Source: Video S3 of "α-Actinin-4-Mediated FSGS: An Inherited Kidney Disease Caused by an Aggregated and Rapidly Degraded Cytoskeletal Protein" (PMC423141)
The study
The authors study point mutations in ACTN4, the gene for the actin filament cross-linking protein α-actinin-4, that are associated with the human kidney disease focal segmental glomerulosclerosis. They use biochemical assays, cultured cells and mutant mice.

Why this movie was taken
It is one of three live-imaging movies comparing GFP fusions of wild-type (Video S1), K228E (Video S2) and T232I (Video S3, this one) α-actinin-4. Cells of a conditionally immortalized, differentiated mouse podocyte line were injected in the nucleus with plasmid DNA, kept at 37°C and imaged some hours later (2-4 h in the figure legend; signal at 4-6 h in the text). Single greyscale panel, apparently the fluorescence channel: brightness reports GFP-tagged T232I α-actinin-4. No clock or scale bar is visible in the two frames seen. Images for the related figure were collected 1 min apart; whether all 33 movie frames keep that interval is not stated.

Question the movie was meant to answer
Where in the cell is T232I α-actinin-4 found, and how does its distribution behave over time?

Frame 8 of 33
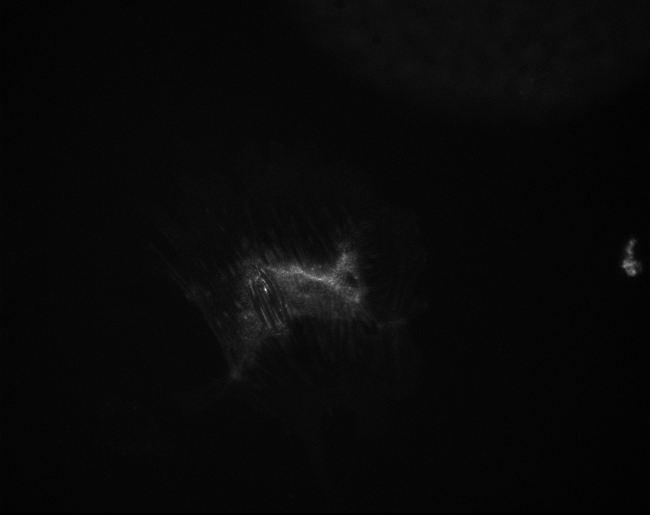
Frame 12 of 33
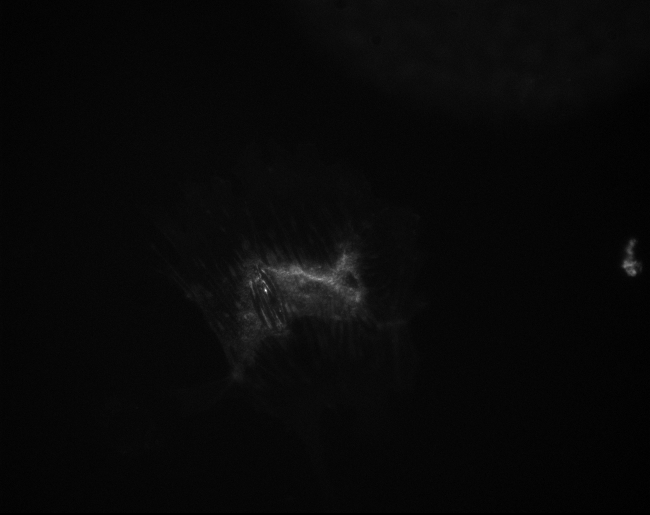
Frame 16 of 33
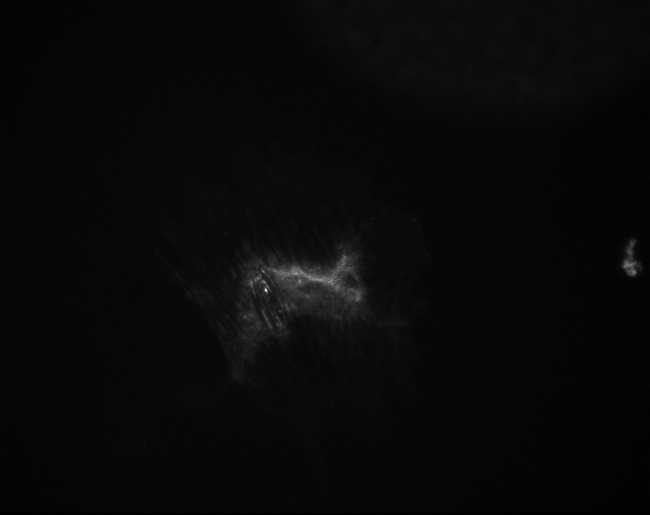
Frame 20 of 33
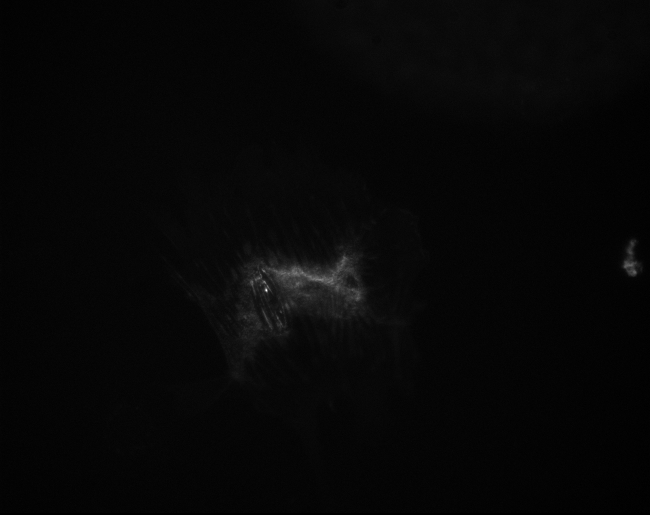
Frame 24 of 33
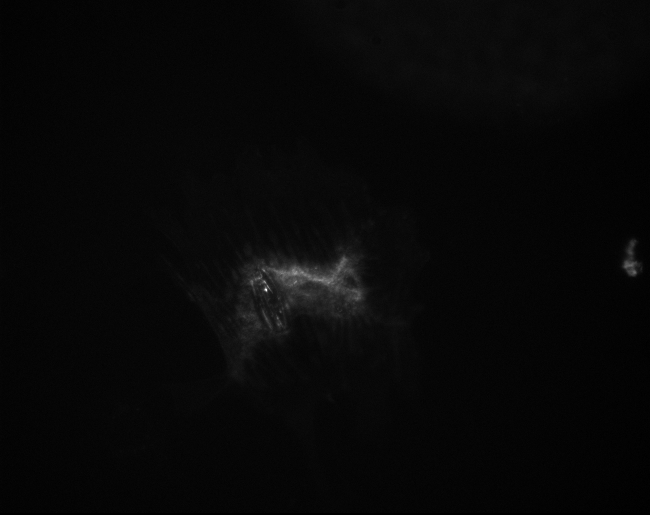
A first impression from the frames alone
A compact T232I α-actinin-4 body appears before the focus change, jumps once, then elongates and turns in place beside a brightening companion. Seen: a point gains contrast from about frame 8 and is prominent by frames 13-14, while the isolated clump is still sharp. It shifts by about its own width between frames 16 and 17, becomes a short tilted rod by about frame 24 and is more upright by frame 33. A fainter neighbour brightens late. Known: disease mutations in this actin-binding domain strengthen F-actin binding and give actin-rich aggregates. Inference: this may be an aggregate or tight actin knot forming during the recording. A single step followed by rest suggests release or pulling by a contractile network, and an elongated body that turns suggests a short cross-linked actin rod. A labelled vesicle or two unresolved bodies would also fit.

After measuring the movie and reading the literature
A bright speck appears and shifts once
In one kidney cell filmed making a disease-mutant protein, one tiny bright speck appears and later shifts sideways, but its late brightening coincides with a focus change, and bright specks also appear or fade within a few frames in the one cell filmed making the normal protein.

The tests that would decide the aggregate reading (z-stack, actin or membrane marker, more cells) cannot be run. Two of my own first claims also failed when tested: that focus drift explains the speck's appearance, and that its light stays constant.

What is seen is one body in one cell. Of 19 local peaks at frames 13-15, it alone has more than doubled since frames 1-3. The cell does drift in focus from the beginning: basal streaks fade and upper bundles sharpen while the debris clump, a poor gauge of the cell's depth, stays sharp until about frame 22. But blurring frames 13-15 to match the bundles at frames 1-3 leaves the body at contrast 0.86, against 0.24 observed. It therefore arrived from another depth, or gained signal locally. Between frames 16 and 17 it shifts about 4 px while fixed references stay still.

What does not hold is the growing, lengthening rod. Its light per cell signal is 31-38 at frames 13-16, drops to 23-32, then returns to 33-42 at frames 26-32, with 48 at the last frame. The second rise coincides with the large focus change, and blurring late frames by under 1 px reproduces the earlier contrast. The body was oblong already at frames 13-16. Its angle changed at the jump and again in the last two frames, but at under 1 px width two merged spots would look the same. A companion does brighten late.

The wild-type movie is the useful comparison. In that one cell, with focus steady and a reference spot flat, 1 of 11 compact peaks appears from almost nothing, brightens about fourteenfold in contrast over frames 38-43 and is gone by frame 45; another burst fades by about frame 35, and a bright mobile body lasts all 18 frames tested. So new bodies are not peculiar to mutant protein. The wild-type bursts are shorter than this body's stay of about 20 frames, but with one cell each that difference has no weight. My jump counts failed their positive control and are withdrawn.

The source paper reports mutant aggregates and lower dynamics, not this event (Figure 2). By eye, this cell sits in the K228E row of Figure 2A although the video is labelled T232I, and Video S2 is the reverse, so the allele is uncertain.

Best reading, about 55%: an ordinary small actinin-bearing spot or vesicle that appeared or arrived and shifted once. A newly formed mutant aggregate remains possible, about 20%. The cause of the jump is untested.

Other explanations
(a) Long-lived mutant actinin/actin aggregate forming at frames 8-13, about 20%. For: local appearance, light roughly doubles, persistence; mutants aggregate. Against: light falls again at 17-25; wild type also makes bodies; no actin marker; allele label uncertain. (b) Pre-existing body seen only through focus drift, about 10%. For: opposite basal/upper trends. Against: matched blur leaves 0.86 instead of 0.24. A body at a quite different depth could still differ. (c) Two bodies exchanging at frames 16/17, about 10%. For: position, angle and aperture light (34 to 23) change together. Against: the body creeps 1.6 px in that direction over frames 13-16. (d) Autofluorescent granule, about 5%. For: a dim neighbour in S1 has puncta at 10-17 counts over a diffuse level of 6. Against: this body reaches 5.9 times mean cell signal. Release or pull by a contractile network: untested, one step only.

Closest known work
Nearest: PMC423141 (source, opened): GFP mutant actinin aggregates in podocytes and is less dynamic. Left as new: only the appearance and single shift of one spot in one cell. PMC6820738 (opened, passages): K255E, T259I and S262P aggregate with actin; live work tracks whole cells. PMC4545552 (opened, passages): review; aggregates contain F-actin, cortactin and synaptopodin. PMC5158186 (opened, passages): Y265H and K255E aggregates in stained cells, raised contractile force. PMC3144672 (opened, passages): review of K256E microaggregates. None of the passages read follows one aggregate in time. Michaud 2006 on K256E dynamics, cited there, was not read.

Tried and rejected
My own first reading, that focus drift makes the body appear, failed the matched-blur test. Constant light was also too strong: it dips at frames 17-25. Jump-rate counts (main 8 of 27, S1 5 of 17, S2 8 of 47) are withdrawn: the main-movie list did not include the known jump. The improved tracker followed the body for frames 8-25 but still did not flag its jump (integer positions make it under 3 px), and what it flagged in the main movie lay along or beside the ridge, so it cannot compare cells. Stage drift as cause of the jump rejected. First fits with a 6 px window were unstable, replaced in a check. Spot census was uninformative. Searches gave no closer match. Cannot be run here: z-stacks, actin or membrane marker, bleaching, myosin inhibition.

